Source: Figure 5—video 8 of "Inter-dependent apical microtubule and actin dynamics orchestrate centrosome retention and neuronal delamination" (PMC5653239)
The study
The authors film cells in cultured slices of embryonic chick spinal cord to ask how the cytoskeleton takes part in delamination, the detachment of newborn neurons from the neuroepithelium.

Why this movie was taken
It is the vector control (pEGFP-N1, EGFP only) for cells expressing Stathmin-GFP, which binds free tubulin and lowers the amount available to build microtubules. The neural tube was electroporated at stages HH10-12, and transverse slices were imaged by wide-field microscopy. pCIG-Neurog2, which promotes neuronal differentiation, labels the nucleus green; EGFP labels the cytoplasm, also green, so both are in one channel. There is no separate membrane, microtubule or actin marker. Single panel; frames are deconvolved maximum-intensity projections (typically 33-34 planes, 1.5 µm apart) taken every 10 min, with a printed clock from 0 to 310 min. The file has more frames than time points, so some may be repeats or pauses. No scale is given for the movie, and the apical side is not labelled in the two frames seen.

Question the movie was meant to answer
How do the shape and position of a Neurog2-expressing cell and its process behave over time when only EGFP is added?

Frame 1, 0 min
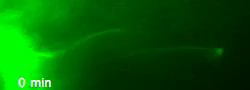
A newborn neuron in the chick spinal cord starts out as part of a neuroepithelium: its cell body settles on the basal side, while a thin apical process still reaches the ventricle and is held to its neighbours by adherens junctions. From other work, leaving this tissue involves actomyosin constriction just behind the apical tip, which sheds the tip (apical abscission), after which the process withdraws toward the cell body. Microtubules run along the process, and the experiment asks whether they are needed. Here Neurog2 pushes cells toward differentiation and EGFP alone leaves tubulin untouched, giving the baseline for Stathmin-GFP.

At the start, the labelled cells still have long, slender processes. Crowded, saturated cell bodies, probably on the basal side, send out one curved process that fades from view part-way. A second, fainter process ends in a small bright swelling far from the somata, plausibly an apical endfoot still at the ventricular surface; a growth cone on an axon would be the alternative. Its link to a particular soma cannot be traced, and no junction marker shows attachment. Nuclear Neurog2 reporter and cytoplasmic EGFP also cannot be separated within the saturated mass. If the swelling is an endfoot, delamination has not yet happened in that cell; a pinched-off tip left behind or a retracting process would show that it has.

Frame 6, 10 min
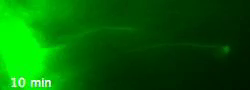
The labelled cell with the distant swelling has not withdrawn its process: after ten minutes the thin shaft still runs into the swelling, with no gap behind it. If this is an apical endfoot, abscission has not visibly happened, as expected so early when tubulin is untouched. The swelling looks rounder than before, but one time point cannot separate remodelling of the tip from a change in focus.

The cell-body mass, the swelling and the other process have all shifted the same way, so most of this displacement is probably the living slice moving or settling rather than a process growing or a soma translocating. The visible end of the upper process has moved somewhat further than the swelling, which could be slight extension or simply more of it coming into view.

The earlier note's single curved process may be two: the short stub at the somata now looks offset from the curved shaft.

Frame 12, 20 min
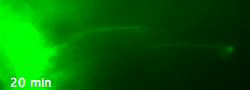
The labelled cell with the distant swelling keeps its process: the shaft still reaches the swelling without a break, so abscission and withdrawal are not visible by 20 min. The swelling looks smaller and more compact. Tip remodelling could do this, but so could a change of focus, so I would not read it as constriction.

The tissue is not moving as one rigid piece. The cell-body mass and the upper process end have shifted toward the swelling more than the swelling itself has moved, so simple slice drift, favoured at 10 min, is not the whole explanation. Local tissue deformation or soma movement is possible, but saturation hides individual cells.

The upper process has a flatter bend, and its visible end has again advanced slightly more than the somata. It is probably extending or straightening, or more of it has come into focus; it shows no retraction. Its base now lines up better with the stub, weakening my suggestion of two processes.

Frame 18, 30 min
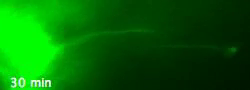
The newborn neurons keep their processes at 30 min, but the geometry between cell bodies and tips is changing. The cell-body mass has again shifted toward the swelling more than the swelling has moved, so that gap narrows a little. Tissue deformation or soma movement remain the candidates.

The upper process and its soma-side base advanced by about the same amount, so this process is being carried along without clear lengthening; that weakens my earlier suggestion of extension. Its base now runs directly into a tapered protrusion of the cell-body mass, supporting a single process there.

The lower process lies flatter, although a slack process would be expected to buckle as the gap shrinks. It may be under tension or shortening, but its link to these somata is unproven and tilt in depth could also flatten it. Its far part is as bright as before and runs unbroken into the now more irregular swelling, with only a modest dip in signal at the neck, so nothing suggests that the tip is being cut off. Only its soma-side part fades, probably by leaving focus.

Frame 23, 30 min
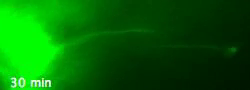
The newborn neurons show no new behaviour here: the clock still reads 30 min, and the cell bodies, both processes and the distant swelling keep the same positions and shapes. This is almost certainly the same time point shown again, so it is not evidence that the processes are stable or that the putative endfoot is still attached.

The neck behind the swelling shows the same modest dip in signal, still continuous with the shaft, so the repeat neither supports nor weakens a coming abscission. A real abscission should leave a gap that persists and widens at later time points as the process draws back toward its soma.

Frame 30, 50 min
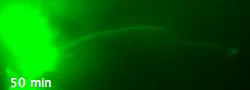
The cell with the distant swelling still holds its tip at 50 min, but the neck of the process is weakening. At 40 min the shaft ran into the swelling at nearly full strength; by 50 min the signal just behind the swelling falls to about half that of the shaft, and the swelling itself is dimmer. The dim neck is still continuous and the shaft has not drawn back toward the cell bodies, so no cut is shown. Early constriction before abscission could thin the neck, but lost focus or little EGFP in a narrow neck would look the same.

The upper process is not retracting. Its visible end moves farther from the cell bodies at each time point while its wavy shaft becomes one smooth arch, mostly between 40 and 50 min, suggesting straightening or tension rather than clear growth.

The cell-body mass becomes rounder, its rear edge advancing while its tapered front fades. A faint short stub now lies beside the upper process's base, so my reading that the taper supported a single process is less secure.

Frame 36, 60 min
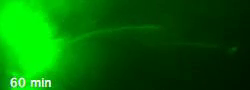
The neck behind the distant swelling stays dim for a second time point but does not break. At 60 min it carries less than half the shaft's signal, still above the tissue background, and the shaft has not clearly drawn back toward the cell bodies. A neck held thin before abscission would fit; so would an unconstricted neck too far out of focus to show its EGFP. The swelling is now smaller and elongated and sits nearer the line of the shaft, as expected if the two are still joined.

The upper process has stopped advancing: its visible end is level with, or slightly behind, its 50-min position while the arch flattens. That fits a process being straightened or beginning to shorten rather than growing, though a small change in focus would look similar.

The cell-body mass keeps changing shape, its rear edge moving most. The stub beside it now lies on the other side of the upper process's base, so it cannot be assumed to be the same structure and gives little support for two processes.

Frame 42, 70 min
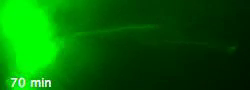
The cell with the distant swelling has not visibly shed its tip at 70 min. The dim stretch reaches somewhat farther back along the shaft than before, but the neck is no fainter than at 60 min, signal still bridges it, and the swelling has hardly moved. A severed process drawing back should leave an empty gap that widens, so a thin or defocused neck explains this better than abscission, although a constricting neck remains possible.

The upper process has lost its arch and is almost straight, mainly because its soma-side part has swung over while its visible end has drawn back only slightly. Pulling from the moving cell body, or shortening that takes up slack, would explain this better than growth.

The cell-body mass no longer shifts toward the tips; it develops two lobes with a notch, probably as cells rearrange. The stub has vanished, so it remains weak evidence for a second process.

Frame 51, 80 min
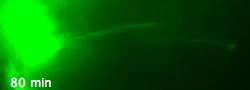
The cell with the distant swelling keeps an unbroken process at 80 min. Its faint shaft runs into the swelling, the neck is slightly brighter than at 70 min, and the swelling remains in place. The neck is therefore more likely thin or out of focus than severed, though nothing here marks its junctions. Followed toward the somata, this shaft continues faintly beneath the end of the upper process, so the two run side by side for a short stretch. That is hard to reconcile with one process and favours two cells, or two processes, overlapping in the slice.

The cell bodies have lost their two-lobed outline and now form one mass tapering toward the upper process, whose base runs straight into that taper. This favours a soma there as the upper process's owner. Its base has swung toward the other process and the shaft bows gently again, while its visible end holds position, so the soma-side movement is probably reshaping it without retraction.

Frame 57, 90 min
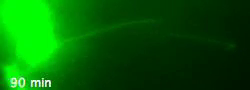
The cell with the distant swelling still shows no withdrawal at 90 min. Its shaft, faint but traceable, runs almost straight to the swelling, which has hardly moved though it is dimmer. That supports my 80-min view that the neck was thin or out of focus rather than severed, as expected for an unabscised process.

The main change is among the cell bodies. The large mass narrows and loses much of its taper as its edge facing the processes draws back slightly, while a neighbouring cell body, previously dim, becomes bright and distinct. Somata are probably shifting past one another or in depth; rising reporter expression is less likely within ten minutes.

The upper process stays joined to the mass but arches again, its base and visible end swinging in opposite directions and both ending slightly closer to the somata. Its base follows the receding mass, so this is probably passive reshaping, not active retraction. The lower shaft's soma-side part has swung toward the upper process, but no continuous link is visible.

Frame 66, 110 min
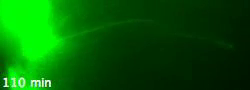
The cell with the distant swelling still shows no apical withdrawal: its tip stays almost in place through 110 min, becoming narrower and drawn out along the shaft.

The upper process stays joined to the somata. It has a shallow kink at 100 min, then becomes a smooth arch by 110 min, its far end now bending toward the lower shaft. The two segments look like parts of one long curve, but the stretch between them carries little signal, and up to 80 min the lower shaft ran on beneath the upper process's end. Two overlapping processes that have come into line are therefore more likely than one. The arch can form without growth or retraction, because the somata move sideways more than the far end of the process does.

The cell-body mass narrows at its lower end as it shifts partly out of view, while the neighbouring soma fades at 100 min and partly brightens again by 110 min. Such a reversal fits movement through the slice or changing focus better than reporter expression.

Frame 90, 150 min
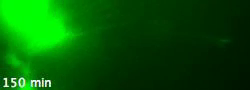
Both labelled processes fade between 120 and 150 min, without the distant tip being carried back to the somata. At 120-130 min both are still traceable and lie roughly end to end. From 140 min most of the upper arch dims, leaving a short, brighter taper at the soma, and the lower shaft falls to traces. Because both dim together, a shift in depth is the simplest explanation; thinning or EGFP cytoplasm draining toward the soma are possible. With so little of the arch visible, its length cannot be judged, so shortening under tension cannot be claimed.

At 140 min the shaft is dark for a short stretch just behind the swelling, whose bright part lies slightly nearer the somata while a dimmer extension stays at the old position. This is a candidate for abscission, but by 150 min a faint shaft meets the swelling again and the tip is one streak, so the process is probably intact.

The cell-body mass extends toward the processes as its lower end recedes, while the neighbouring soma breaks into dim, elongated patches, probably by moving in depth.

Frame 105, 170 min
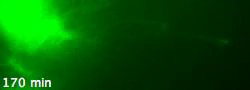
The distant tip has still not been withdrawn. From 160 min its shaft can again be traced to the swelling, which becomes compact by 170 min but stays nearly in place. This recovery weakens the case for abscission at 140 min; the process was more likely dim or out of focus than severed or drained.

The upper process again forms a faint, shallow arch. At 170 min it ends in a small swelling of its own, beside the start of the lower shaft but offset from it. This fits two processes: the swelling could be a growth cone or the end of a process about to retract. It could equally be a varicosity or kink, and a single time point cannot decide.

The somata are rearranging. Their leading edge recedes by 160 min, then forms a blunt taper by 170 min as the lower margin dims, while another thin process becomes visible above. The neighbouring soma becomes a slanted streak, probably by elongating or moving in depth.

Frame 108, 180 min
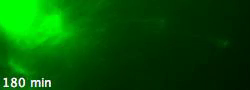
The upper process now looks still more like a separate process with its own tip. Its small terminal swelling persists for a second time point, slightly farther sideways from the lower shaft, with no visible link between them. This supports two processes, although a varicosity beside a dim stretch remains possible. Its end neither advances clearly nor withdraws while the shaft loses its arch, so the process is probably straightening rather than growing or retracting.

The distant tip also stays in place. It is dimmer and more diffuse, and the shaft behind it has faded to traces; similar fading reversed at 160 min, so this is not good evidence for abscission.

Among the somata, a smaller angular cell body becomes distinguishable from the large rounded mass as the signal between them falls and the blunt taper dims. Cells probably slid apart or shifted in depth; division cannot be inferred from this.

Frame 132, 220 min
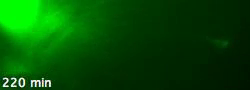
One labelled process now withdraws toward the cell bodies. The small swelling at the end of the upper process makes a first backward step by 190 min, still trailing a shaft to the somata, then moves about twice as far in each of the next two steps. By 210 min it has covered roughly half the distance to the cell-body mass, while the somata shift mainly sideways. By 220 min it is lost, having either merged into the glow near the somata or left focus. Sustained, faster movement in one direction fits active retraction rather than the passive reshaping seen earlier; a severed process in a vehicle-treated cell of the same study speeds up in the same way (Figure 5—video 1). This corrects my 180-min reading of simple straightening and makes an advancing growth cone unlikely. Nothing here reports the motor that drives it.

The distant swelling stays put and keeps a thin shaft pointing toward the somata throughout, so it is unlikely to be a tip left behind by this process; another cell's attached endfoot fits better. No severing of the retracting process was visible, so its delamination is plausible but unproven.

The angular soma loses its distinct outline by 190 min, probably by shifting in depth.

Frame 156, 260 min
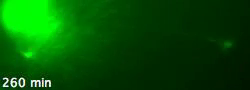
The distant tip still has not been withdrawn, and the thin shaft behind it, pointing toward the somata, remains traceable from 230 min onward. A tip left behind by the process that retracted before 220 min would not be expected to keep such a shaft, so two processes remain the better reading, with this one probably belonging to another, undelaminated cell. By 260 min the swelling is compact, with a short dimmer stretch between it and the shaft; signal still crosses it, so this is not abscission. The withdrawn process does not reappear, which supports retraction over a brief loss of focus. The tip drifts slightly inward at 250 min and outward again at 260 min, so small steps of this size are not withdrawal.

Beside the main somata, a small labelled body emerges: faint at 230-240 min, rounder at 250 min with a thin curved strand leading toward the cell mass, then compact and much brighter at 260 min. It could be the tip of a new process, possibly an early axon, or part of another cell coming into focus; a shed fragment is also possible.

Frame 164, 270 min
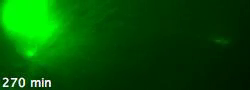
The distant tip shows no real withdrawal at 270 min. Its centre lies slightly nearer the cell bodies than at 260 min, but that only undoes the outward step of the previous interval and returns it to its 250-min position, so it is fluctuating about one place, as an anchored endfoot can. Its compact swelling becomes a short streak along the former shaft direction, covering the dimmer stretch seen at 260 min, so that stretch was not a lasting separation. The shaft behind it is now almost invisible.

The small body beside the somata loses its pointed outer end and becomes rounder and dimmer, moving slightly toward the cell mass. A faint strand seems to lead from it to that mass, as at 250 min, which favours a process tip or small protrusion over a shed fragment. It shows no outward growth, so an extending axon gains no support; rounding or a change in depth would fit.

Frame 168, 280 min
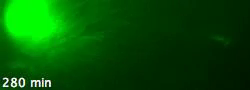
The distant tip keeps its position at 280 min: its outer end stays where it was while the streak lengthens slightly and bends, its outer part angling away from the rest. Steady withdrawal is not happening. An attached tip changing shape fits, although an abscised remnant staying in place would also look like this.

Near the somata, a faint strand with a splayed end appears, pointing roughly toward the distant tip. It could be the soma-side part of that tip's process, but the long dim stretch between them leaves this unproven. A newly grown process or the earlier retracted one are alternatives.

The small body beside the somata vanishes as the outline of the cell mass becomes rounder. It may have been drawn into the mass, but these simultaneous changes fit a shift in depth equally well, so this is not evidence of shedding.

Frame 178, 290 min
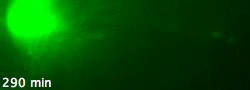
The distant tip now divides into two parts, making this the most direct candidate yet for apical abscission. The bent streak of 280 min becomes a compact swelling on the soma side and a dimmer spot farther out, with a dark gap where the bend was. The inner swelling could be the severed end of a process and the outer spot its shed tip, so the bend I read as an attached tip changing shape may have been an early stage of this. However, the inner swelling has not drawn back toward the somata. A thin bridge with too little EGFP, or two neighbouring endfeet, would look the same, and earlier gaps have closed.

The soma-side strand loses its splayed end and becomes blunt and blurred without extending, so it gives no support for new growth. The main somata shift slightly toward the tips, and a faint, short protrusion becomes visible beneath them, possibly another cell coming into focus.

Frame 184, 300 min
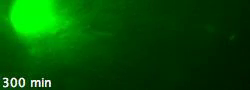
The case for apical abscission strengthens at 300 min, because the two parts of the distant tip move apart. The inner swelling lies nearer the somata while the outer spot hardly changes its distance from them, so the dark gap grows by roughly half. A severed process beginning to withdraw from a shed tip would do this, as known from other work on these neurons. Slice movement, which shifts somata and outer spot sideways together, cannot explain the widening.

Caution remains: the inner swelling becomes very faint as the outer spot sharpens and brightens, so a depth change could be exposing different parts of the process or two neighbouring endfeet. One step is not sustained retraction, and no shaft links the swelling to a soma.

Near the somata, the blunt strand is now thin and reaches slightly farther toward the tips. It may be extending, but it has also come into sharper focus. The protrusion beneath the somata persists as a diffuse patch.

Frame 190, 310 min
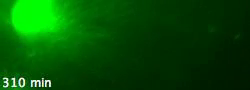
The two parts of the distant tip remain apart and separate slightly further at 310 min, so this gap, unlike the earlier dark stretch, has now lasted three time points. The latest widening is not withdrawal: the inner swelling keeps its distance from the somata, while the outer spot moves away from them. That leaves abscission open rather than excluded, because in a vehicle-treated cell of the same study the severed end drew back a little, paused for about 20 min, and only then withdrew fast (Figure 5—video 1). There the shaft stayed visible behind the severed end; here no shaft is seen behind the inner swelling. Two endfeet of different cells moving independently could look the same.

Near the somata, the thin strand blurs and no longer reaches as far, so the extension suggested at 300 min was probably sharper focus. The diffuse patch beneath them resolves into a small curved body with no visible link to the cell mass, possibly part of another cell.

By the end of the recording, this control shows one process that probably retracted before 220 min, with intact microtubules presumed, and a distant tip whose delamination remains unproven.

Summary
A newborn neuron in the chick spinal cord keeps an apical process to the ventricle until it delaminates. Other work shows that actomyosin constriction sheds the apical tip (PMC7892903), and the process then withdraws (PMC7252506). Here Neurog2 promotes differentiation, and EGFP alone should leave tubulin untouched.

From 0 to 180 min, labelled cells keep long, slender processes. The upper one straightens and arches repeatedly. At 110 min it lines up with the distant shaft, but that shaft runs beneath its end up to 80 min, so these are probably two processes. The upper end's swelling, visible from 170 min, moves toward the cell bodies between 180 and 210 min and is lost by 220 min, probably through active retraction.

The distant tip, probably an apical endfoot, stays near its original place. Its neck dims at 50-80 min without breaking, and a dark stretch at 140 min closes again; a shaft is traceable at 160-260 min. From 290 min two spots lie there with a dark gap, farther apart by 310 min, without sustained withdrawal. Meanwhile the cell-body mass shifts sideways, partly out of the field, and neighbouring cell bodies come and go, partly through changes in depth.

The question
The movie answers partly. With only EGFP added, a Neurog2-condition cell holds a long, flexible process for about three hours, then probably withdraws it within roughly 30-40 min (180-220 min), speeding up after the first step. The 0, 50 and 110 min frames show the extended process; by 220 min it is gone and it does not return.

The movie does not clearly show apical abscission. The end of the retracting process was never seen attached at the ventricle or being cut. The separated spots at 290-310 min are the best candidate, and the recording ends too soon to see whether a fast withdrawal follows. Saturation hides individual cell bodies and nuclear Neurog2 reporter, so no process can be assigned to one cell with certainty. This movie alone cannot show that retraction needs microtubules; that requires the Stathmin-GFP comparison.

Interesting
1. The process reshapes before it withdraws, with arches forming and flattening at 50-180 min. The somata move sideways more than the far end does, so soma movement could bend the process; changing tension, drift and tilt may contribute. Confidence is low to moderate. Laser-cutting the shaft and measuring recoil, with a membrane marker in 3D, would test it.

2. A distant tip remains after the upper process retracts. It could be a shed apical remnant or another cell's endfoot. The shaft that persists behind it before, during and after the retraction, and its early overlap with the upper process, favour the second. Confidence is moderate. Sparse membrane labelling with ZO-1 or N-cadherin would identify it; photobleaching the tip would test cytoplasmic continuity.

3. The cell-body mass looks more rounded at 310 min than at 50-110 min, and its taper is lost. Somata may round up once a process stops pulling on them, but the mass is cut by the edge of the field from 70 min, and sorting or depth changes could do the same. Confidence is very low. Single-cell labelling with a nuclear marker in a second colour, in a wider field, would relate soma shape to the time of retraction.

